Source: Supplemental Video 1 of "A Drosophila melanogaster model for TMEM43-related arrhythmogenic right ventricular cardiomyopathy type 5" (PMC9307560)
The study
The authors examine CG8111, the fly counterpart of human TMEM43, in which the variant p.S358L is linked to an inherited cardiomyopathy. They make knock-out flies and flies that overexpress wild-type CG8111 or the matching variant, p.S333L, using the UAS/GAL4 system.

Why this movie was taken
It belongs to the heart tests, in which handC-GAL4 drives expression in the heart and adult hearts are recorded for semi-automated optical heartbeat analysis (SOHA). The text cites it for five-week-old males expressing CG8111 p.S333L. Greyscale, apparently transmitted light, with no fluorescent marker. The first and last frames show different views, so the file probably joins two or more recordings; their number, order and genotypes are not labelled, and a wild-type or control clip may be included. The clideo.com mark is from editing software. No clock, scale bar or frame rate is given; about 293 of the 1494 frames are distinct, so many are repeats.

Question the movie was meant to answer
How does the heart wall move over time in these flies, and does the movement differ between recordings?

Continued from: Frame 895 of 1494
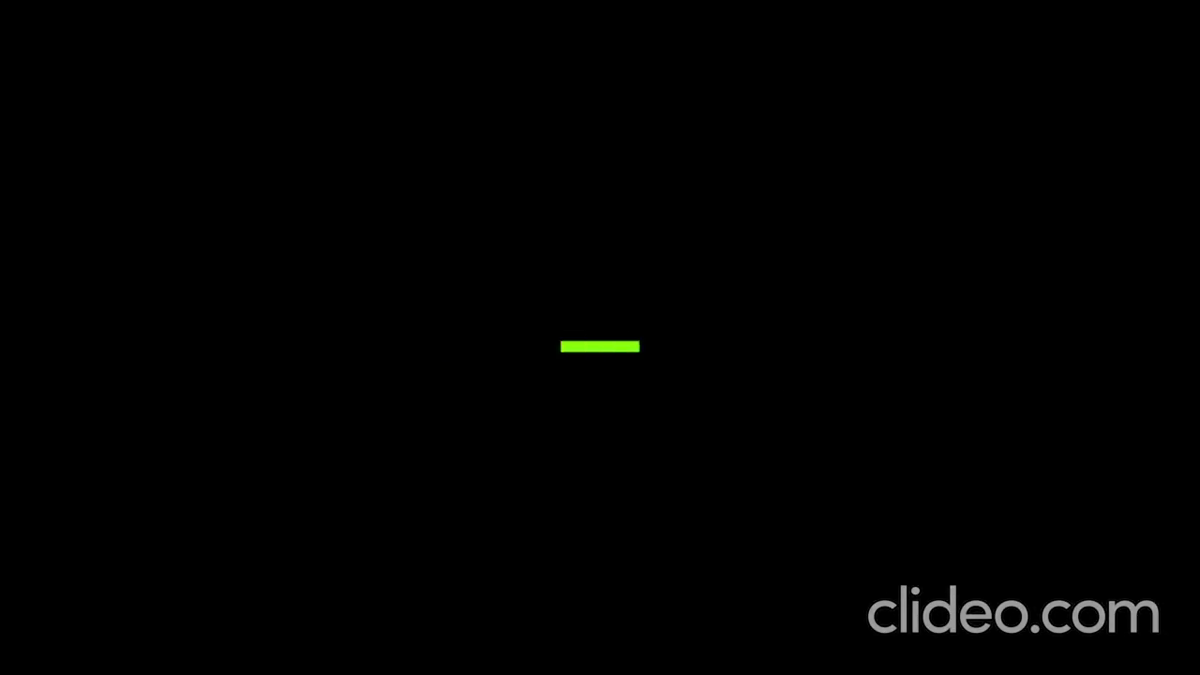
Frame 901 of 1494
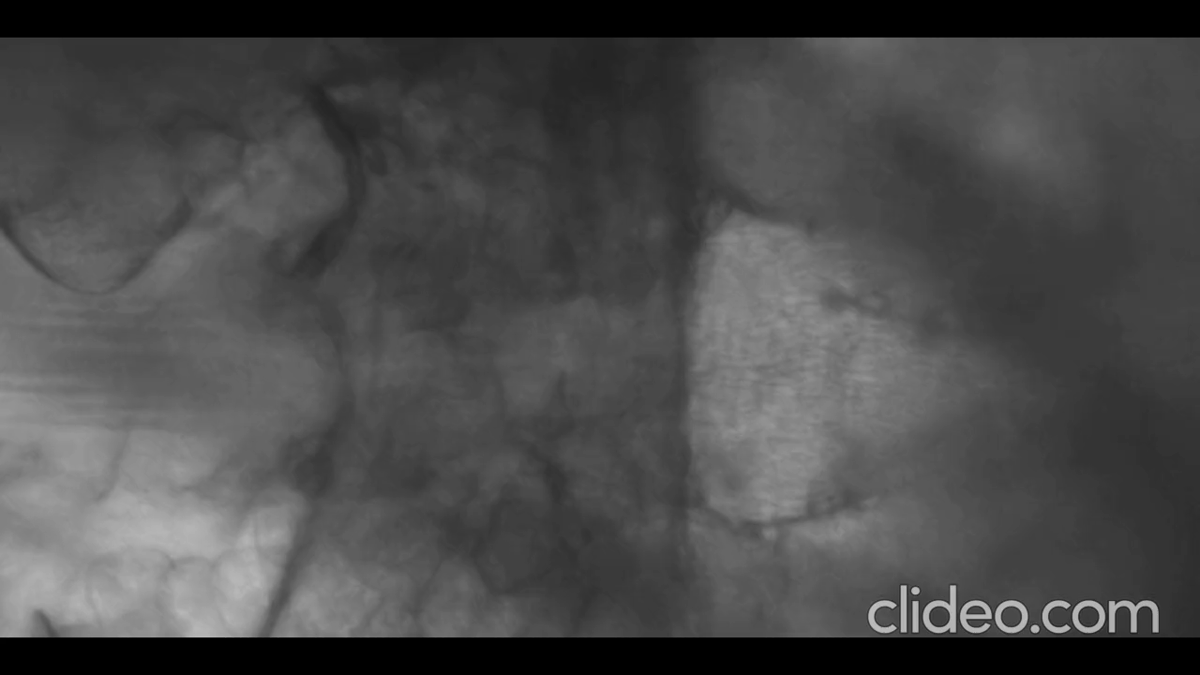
A second fly's abdomen now appears, and because the handC > CG8111S333L title closed just before it, this heart most likely expresses the variant. Its cardiomyocytes are probably part of a tube running lengthwise past the dark central cuticle band. Straight, parallel fibres lie along the axis on one side of the band, perhaps ventral longitudinal muscle. On the other, a bright, finely striated stretch fills a gap between two dark margins. The large rounded body on one flank could be a fat cell or pericardial nephrocyte, and the packed rounded cells on the other are probably fat body.

No gross disruption of the tissue is obvious, but much of the wall is hidden. The fine striations resemble the texture that the wild-type-overexpressing heart showed only between its beats, so this heart is probably in diastole here, though one view cannot prove it. Wall spacing cannot be compared with the first fly, since segment and focal depth may differ. Any p.S333L effect has to be read from the wall's movement and its timing.

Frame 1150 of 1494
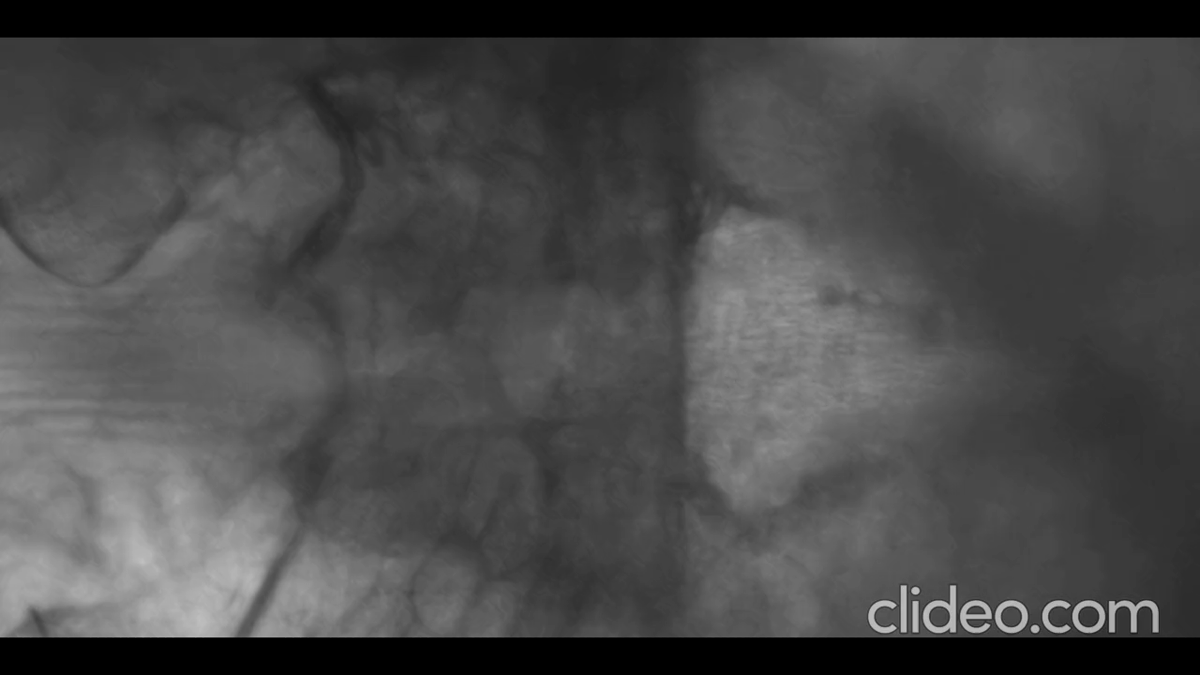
The heart first beats and then stops. It contracts four times (near frames 913, 937, 979 and 1000) at uneven spacing of about 24, 42 and 21 frames. Each time the fine striations blur, a sharp lengthwise margin moves inward from one side with a bright strip opening outside it, and the striated texture comes back within roughly six to nine frames of the peak. That margin is probably the heart wall narrowing the tube.

From about 1006 to the end of the interval no contraction occurs, over 140 frames. Slow drift of the tissue shows that the recording is still running. The wall keeps the striated, open texture it had between beats, so this is a pause in diastole rather than sustained systole. The longest gap between beats in the wild-type-overexpressing fly was about 36 frames. In other work from the same laboratory, heart-specific p.S333L causes arrhythmia and reversible diastolic arrest at five weeks [PMC12618784]; this pause is consistent with that, though one fly cannot establish it. The failure probably lies in starting excitation, since the muscle has just contracted and relaxed fully.

Alongside the first two beats, the packed cells on one flank, probably fat body, are drawn into elongated folds over some 30 frames and stay there. The opposite flank barely moves. As the heart contracts and relaxes with the folds in place, a separate gut, body-wall or alary pull is more likely than the heartbeat.

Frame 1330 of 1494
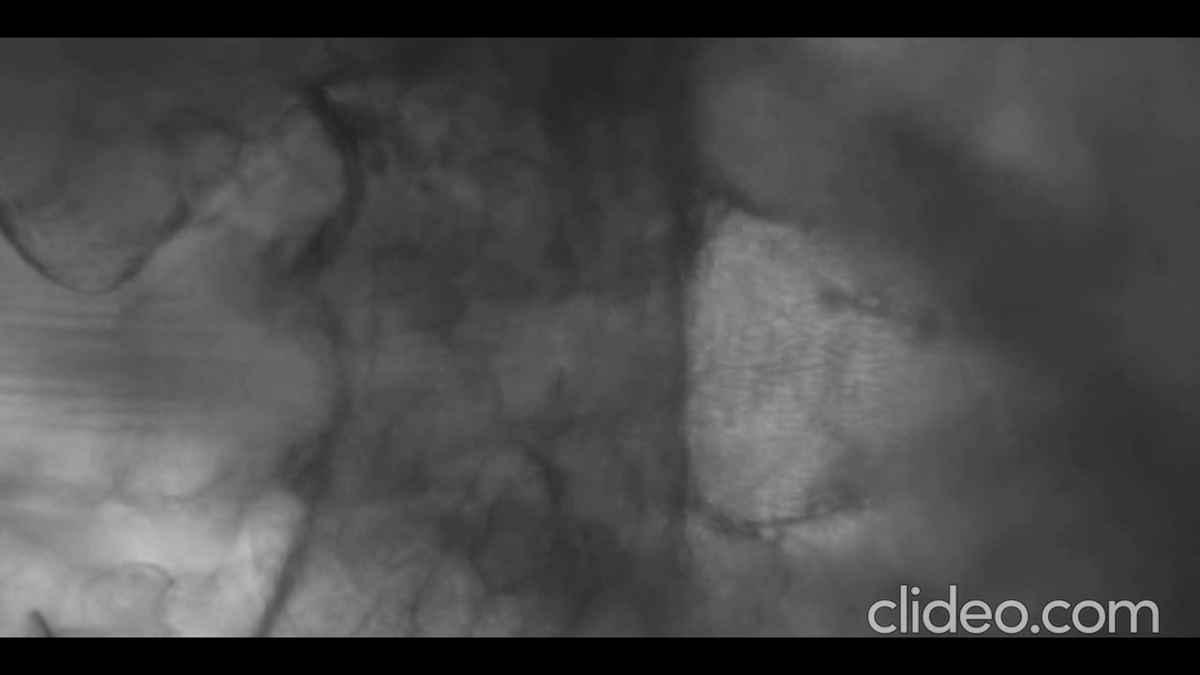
The arrest is reversible: after a gap of about 177 frames from its last beat, the heart contracts near frame 1177 and runs a burst of five beats (1177, 1195, 1219, 1249 and 1276), about 18 to 30 frames apart, before falling still again. In each, the striations blur, the lengthwise wall margin moves inward beside a bright strip, and the striated resting texture returns within a few frames. The first beat after the pause is about as large as those before it, so contractility seems kept and the fault is more likely in initiating or conducting excitation. Spacing inside the burst is close to that of the wild-type-overexpressing fly, so what sets this heart apart so far is mainly pauses rather than slow beats.

The neighbouring fat-body folds partly open during the third beat and close again, then open into packed rounded cells during the fifth and stay open. The heart beats and rests with the same wall texture in either arrangement, so the two tissue positions are not systole and diastole. The change probably reflects a pull from gut, body-wall or alary muscle, with the heartbeat perhaps releasing tissue that was caught.

No further beat follows from about 1280 until the last view, which may catch the start of another contraction or only a slight shift. Whether p.S333L causes the pauses needs more flies.

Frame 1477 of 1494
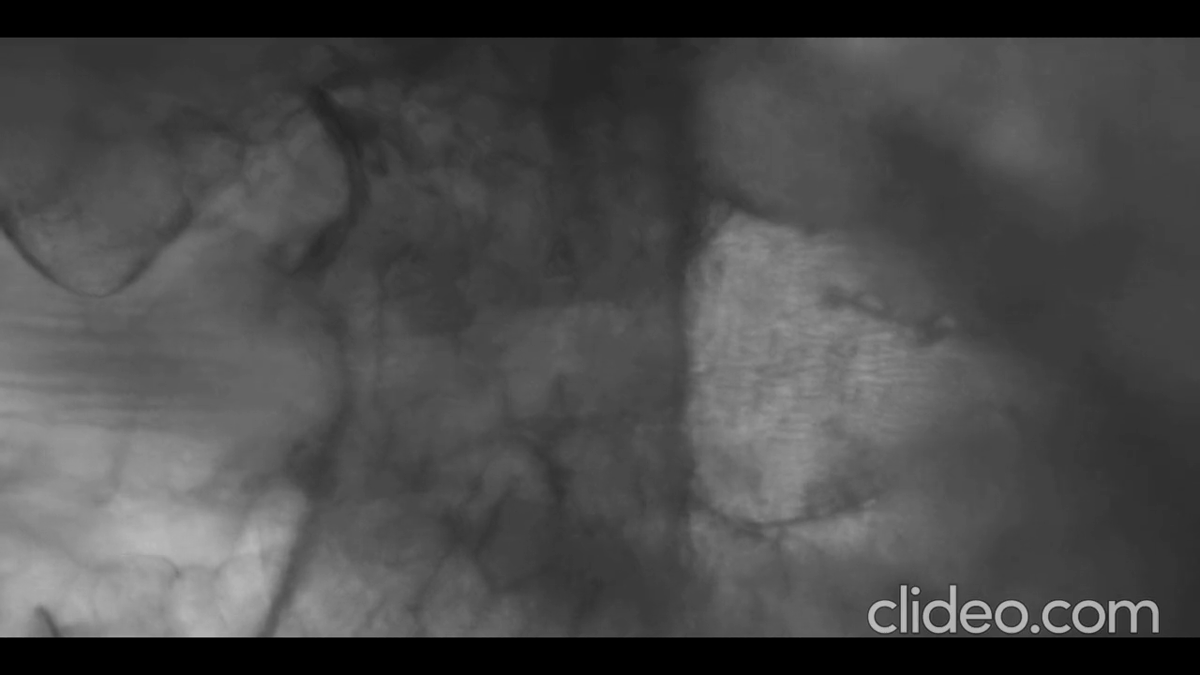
The heart beats only three times in this interval, near frames 1336, 1363 and 1468. The first ends a gap of about 60 frames, the second follows by about 27, and the third comes only after about 105. Each contraction is complete: the striations blur, the lengthwise wall margin moves inward beside a bright strip, and the resting texture returns within about ten frames. Contractions therefore remain full-sized while their timing fails, which fits intermittent loss of pacemaking or conduction better than weak or slowly relaxing muscle.

Between beats the wall holds the striated, relaxed shape, so the long gap is again diastolic. The neighbouring cells, probably fat body, stay in the rounded arrangement, with the boundary between them shifting slightly around each beat, and the large rounded body opposite barely moves.

Across this fly, gaps between beats run from about 18 to 177 frames, against 21 to 36 in the wild-type-overexpressing fly, so the two recordings differ clearly in rhythm. That matches the arrhythmia reported for heart-specific p.S333L overexpression [PMC12618784]. One animal each cannot separate genotype from individual or preparation differences, and a knock-in at the endogenous gene did not significantly alter heart rate or rhythm [PMC13133764], so expression level may matter.

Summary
The fly heart is a cardiomyocyte tube that pumps hemolymph. In other fly hearts, calcium entry triggers myofibril shortening, and calcium reuptake plus elastic recoil of matrix and alary attachments restores diastole. The movie has no clock, so times are frame numbers.

The first fly follows a title naming handC > CG8111WT, five-week-old male. Between 154 and 733 it beats 22 or more times, including one already under way at the start (157). Each time, wall and attached tissue move together, striations give way to lengthwise margins, and the tissue returns to nearly the same rest. The stillness during the fade (763 to 808) is probably a held picture.

The second fly follows the title handC > CG8111S333L, five-week-old male, and appears at 901. It beats four times (913 to 1000), stays relaxed until about 1170, beats five times (1177 to 1276), rests, beats at 1336 and 1363, and then only at 1468. Neighbouring tissue, probably fat body, folds early on and unfolds around 1276.

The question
The movie largely answers this. Both hearts narrow briefly and relax to one resting texture, and individual contractions last a similar number of frames. The difference is timing. In the wild-type-overexpressing fly beats recur every 21 to 36 frames, about 26 on average, with none missed. In the p.S333L fly gaps run from 18 to 177 frames: bursts at near-normal spacing are separated by pauses of about 60, 105 and 177 frames. The wall is relaxed during these pauses, so they are reversible diastolic arrest rather than prolonged systole. This agrees with the arrhythmia and reversible diastolic arrest reported for heart-specific p.S333L in five-week-old flies [PMC12618784].

One animal per genotype cannot attribute the difference to p.S333L. The segments differ, wall edges are partly hidden so fractional shortening is not comparable, and the playback rate is unknown.

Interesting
1. The p.S333L heart stops in diastole and restarts with full-sized beats. This points to failed initiation or conduction of excitation rather than weak muscle; confidence is high for the pauses and moderate for that reading. Intracellular recording or GCaMP imaging during a pause would show whether action potentials or calcium waves are absent, or present without contraction. Follow-up work links the variant to damaged mitochondria and lost ER-mitochondria contact [PMC12618784], so ATP supply could be measured alongside.

2. In the first fly, the stretch with lengthwise fibres moves about one frame before the cross-striated stretch and relaxes earlier, as a contraction wave would. The order is seen in most beats, but the lag is below the spacing of the frames examined. Faster imaging of calcium along the tube would give its direction and speed, and whether p.S333L slows it.

3. In the second fly, flanking tissue switches between folded and open positions while the heart beats in both. A pull by gut, body-wall or alary muscle is likely, so such movement should not be read as heartbeat. Confidence is moderate; recording with gut removed and alary muscles labelled would test it.

